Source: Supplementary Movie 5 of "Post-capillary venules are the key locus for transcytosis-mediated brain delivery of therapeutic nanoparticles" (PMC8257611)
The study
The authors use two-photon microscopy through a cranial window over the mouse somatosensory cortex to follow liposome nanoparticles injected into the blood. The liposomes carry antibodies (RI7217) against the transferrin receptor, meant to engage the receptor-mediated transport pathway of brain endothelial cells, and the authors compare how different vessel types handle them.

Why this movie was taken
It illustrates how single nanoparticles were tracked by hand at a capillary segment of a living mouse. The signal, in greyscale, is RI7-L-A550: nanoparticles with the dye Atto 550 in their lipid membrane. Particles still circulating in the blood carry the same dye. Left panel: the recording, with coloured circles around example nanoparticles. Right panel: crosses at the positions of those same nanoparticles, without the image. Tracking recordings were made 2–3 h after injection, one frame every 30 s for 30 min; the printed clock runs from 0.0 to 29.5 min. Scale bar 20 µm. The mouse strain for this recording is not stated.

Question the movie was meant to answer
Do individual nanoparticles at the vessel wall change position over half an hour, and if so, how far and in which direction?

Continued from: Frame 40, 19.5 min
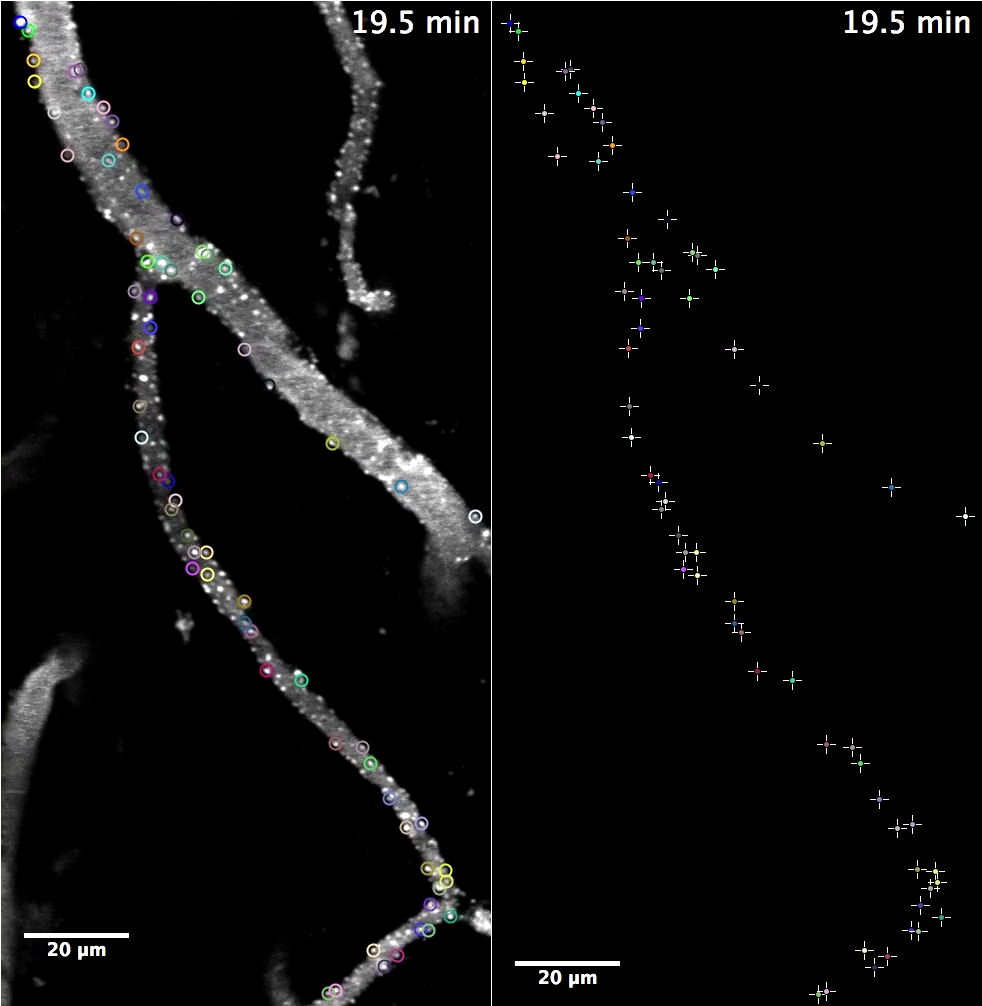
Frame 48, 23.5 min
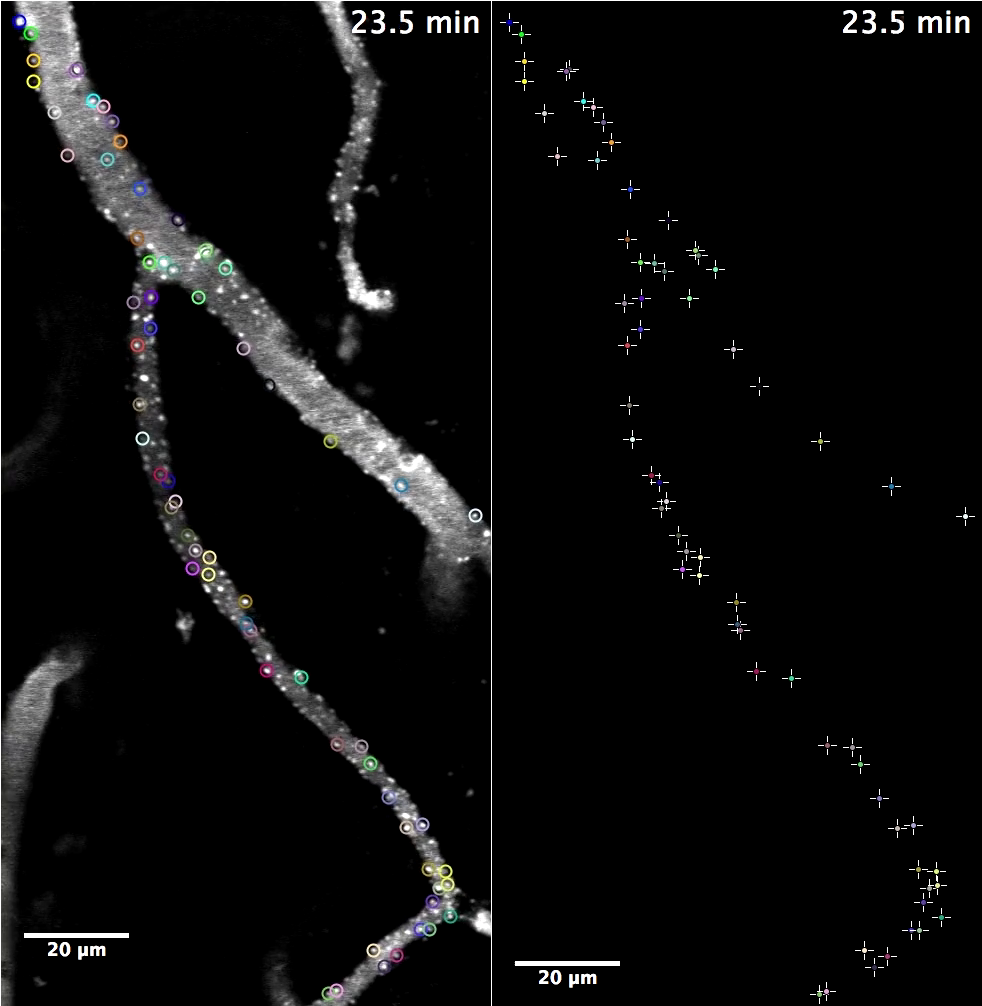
The endothelium keeps most particles parked while moving a few, and one has now reversed. The particle at the narrow branch's mouth that had moved toward the junction goes back down the branch by about 2.3 µm. It creeps from about 20 min, with about a third of the travel in the last 30 s, while the particle across from it stays fixed. Back-and-forth travel on one stretch of wall counts against steady flow drag. It fits an endosome switching between opposing motors, but confined diffusion on the membrane would also reverse.

On the wide vessel, another particle moves nearly 2 µm toward the junction, approaching a stationary neighbour. Midway down the narrow branch, one advances about 1.2 µm away from the wide vessel. The wide-wall pair now nearly overlaps, but the junction pair has stopped closing at about 1.1 µm, so approach need not end in merger.

In the neighbouring capillary, the even lumen begins to split into bright and dark stretches from about 22.5 min, and by 23.5 its upper part and its end are clearly brighter. Flowing blood would average these out within a frame, so its flow has probably slowed sharply. No marked particle visibly enters the parenchyma.

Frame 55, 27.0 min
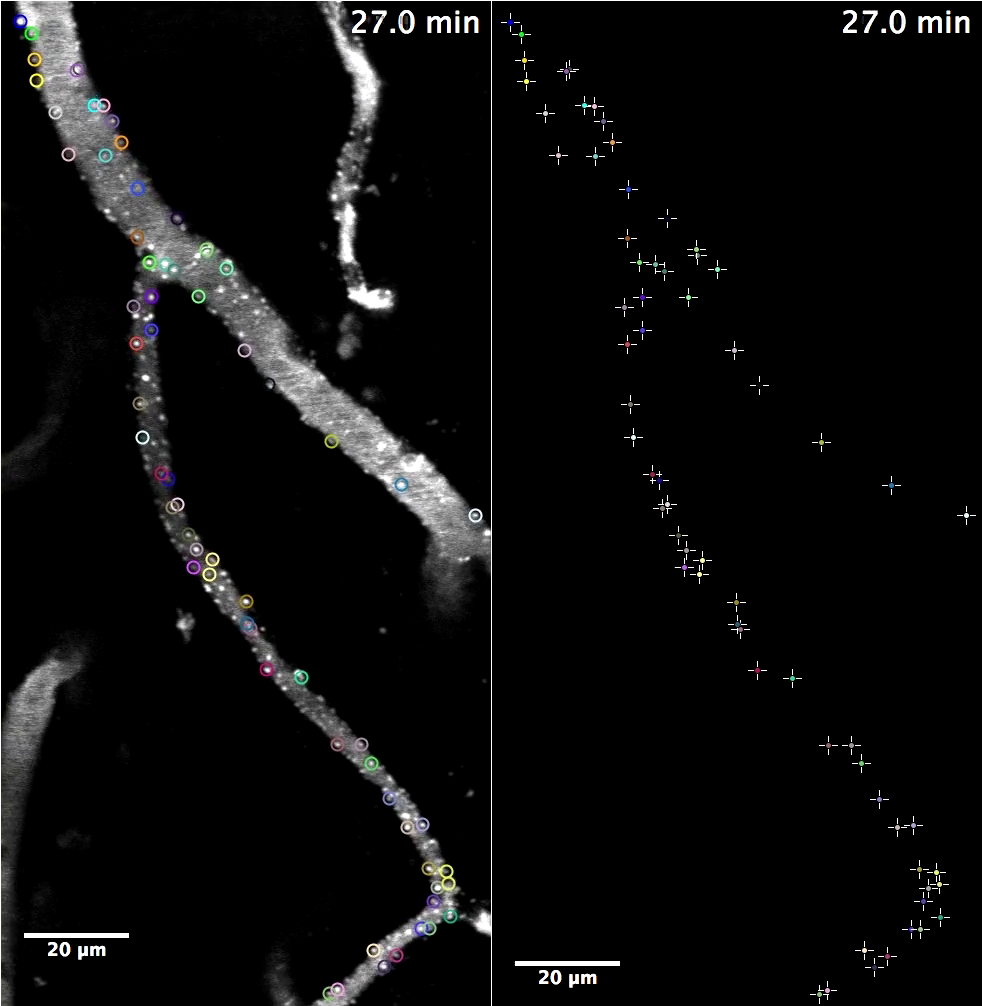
The wall-associated particles are back in a holding phase: over 3.5 minutes every marked one shifts by less than about 1 µm. The particle at the narrow branch's mouth continues down the branch by only about 0.8 µm. On the wide vessel, two particles make similarly small shifts in opposite directions. The close pair at the junction is still about 1.1 µm apart, so a stable gap now looks more likely than imminent fusion.

The neighbouring capillary changes most. A bright luminal segment appears by 24.0 min at a bend and lengthens from about 3 to 11 µm by 27.0, its leading end creeping toward the capillary's far end behind a dark gap. Above the bend, a second bright column advances about 13 µm the same way between 24.0 and 27.0 min. That is roughly 0.07 µm/s, thousands of times slower than normal capillary blood, so the vessel has nearly stalled, with liposome-rich plasma columns probably separated by dye-excluding blood cells. Cortical stalls can last minutes and recur in the same capillary (PMC12340613), which fits the stationary bright patches seen here in the first minutes.

No marked particle visibly enters the parenchyma.

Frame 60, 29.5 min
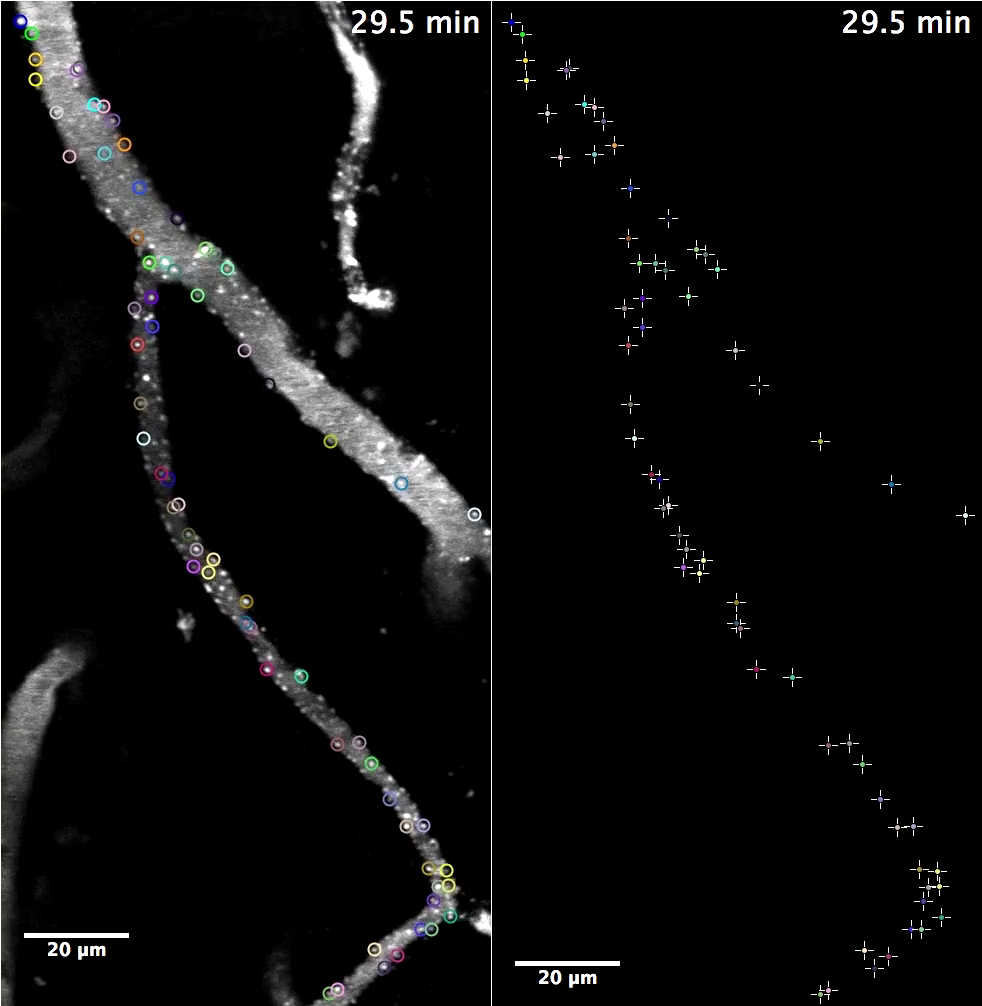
The endothelium ends the recording in a holding phase: over 2.5 minutes nearly all marked particles shift by less than about 0.7 µm. The main exception is the close pair at the junction. One partner is marked about 1.5 µm farther from the branch while the other stays put, widening their spacing from about 1.3 to 2 µm. If real, they were separate particles or endosomes; but most of this shift falls in the last 30 s and lands on a faint spot, so a switch of marked particle is possible.

The neighbouring capillary stays nearly stalled to the end. Its bright segment keeps both ends in place, dimming only slightly along the middle, while the column above it creeps about 6 µm more and the dark gap below it barely 2 µm. Movement has slowed to about 0.01 to 0.04 µm/s, so the trapped plasma shows no sign of being washed out.

Over the half hour, most particles stayed anchored and a minority moved a few micrometres along the wall, in either direction. Intermittent endosomal transport fits best, but membrane diffusion remains open. No marked particle visibly entered the parenchyma, although submicrometre exit across the wall would be unresolved here.

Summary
Brain endothelium normally takes up transferrin through receptor-mediated endocytosis, and these liposomes probably bind the same receptors. At 0.0 min, Atto 550 marks circulating liposomes in the lumen and discrete puncta along the walls. The vessel walls hold most puncta throughout, while blood passes beside them. A minority travel in short steps with long pauses. Early movers appear at the branch mouth by 2.0 min and on the wide vessel between 2.5 and 3.5 min, in opposing directions. Two narrow-branch particles move away from the wide vessel: one between about 5.0 and 7.5 min, the other from 8.0 to 10.0 and again after about 22 min. Other particles reverse, including a dim one at the branch mouth, which goes up by 2.0 min, down by 13.5, up at 18.0 and down again from 20. A junction pair converges to about 1 µm and is marked apart again at 29.5 min. This behaviour fits endosomes intermittently carried on microtubules, but the movie labels neither endosomes nor the membrane, so surface diffusion remains possible. The parenchyma gains no detectable marked particles.

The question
Yes, some wall-associated particles change position. The movie answers this clearly for movement along the wall and not for crossing it. Comparing 0.0 with 29.5 min, 39 of 67 marked particles end within 1 µm of their start, close to residual drift and marking error, and the median is 0.7 µm. Six end more than 2 µm away. The longest net shifts are about 4–5 µm, by a junction particle and one in the narrow branch. Travel runs both ways along the vessels, with reversals. Hand-picked particles may not represent all of them, a few dim ones could have been confused with neighbours, depth motion is unseen, and submicrometre passage through the endothelium would be unresolved. Liposomes with this antibody are reported to be released to brain mainly at post-capillary venules, hardly at capillaries (PMC9608573).

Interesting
First, some particles return almost to their origin. Two on the wide vessel move about 1.5–2 µm by 4.0 min. One visits its start briefly at 5.5–6.0 min and is back for good by 16.0; the other returns from about 21.5. This could reflect tethering or bidirectional motors within one cell region. Faster imaging with labelled endosomes, with and without microtubule disruption, would test it.

Second, the neighbouring capillary nearly stalls twice: stationary bright patches until 1.5 min, then bright plasma columns from about 23 min that creep ever more slowly and are still trapped at 29.5. Line scans with a plasma dye would test stalling and whether it increases particle binding.

Third, a dim cell-like body outside that capillary turns and extends toward the wide vessel between 4.0 and 11.5 min and later sheds or separates a small piece. A motile perivascular or immune cell is likely; whether it carries liposomes or is autofluorescent is unknown. A leukocyte and microglia marker would tell.

Fourth, narrow-branch puncta are fewer and dimmer at 29.5 than at 4.0 min, and the branch lumen also dims by about a third or more, while the wide lumen brightens. Bleaching alone would not dim replenished blood, and another vessel slowly comes into view beside the branch, so slow focal drift probably contributes; degradation or release is possible. Imaging a full depth stack over time would separate these.

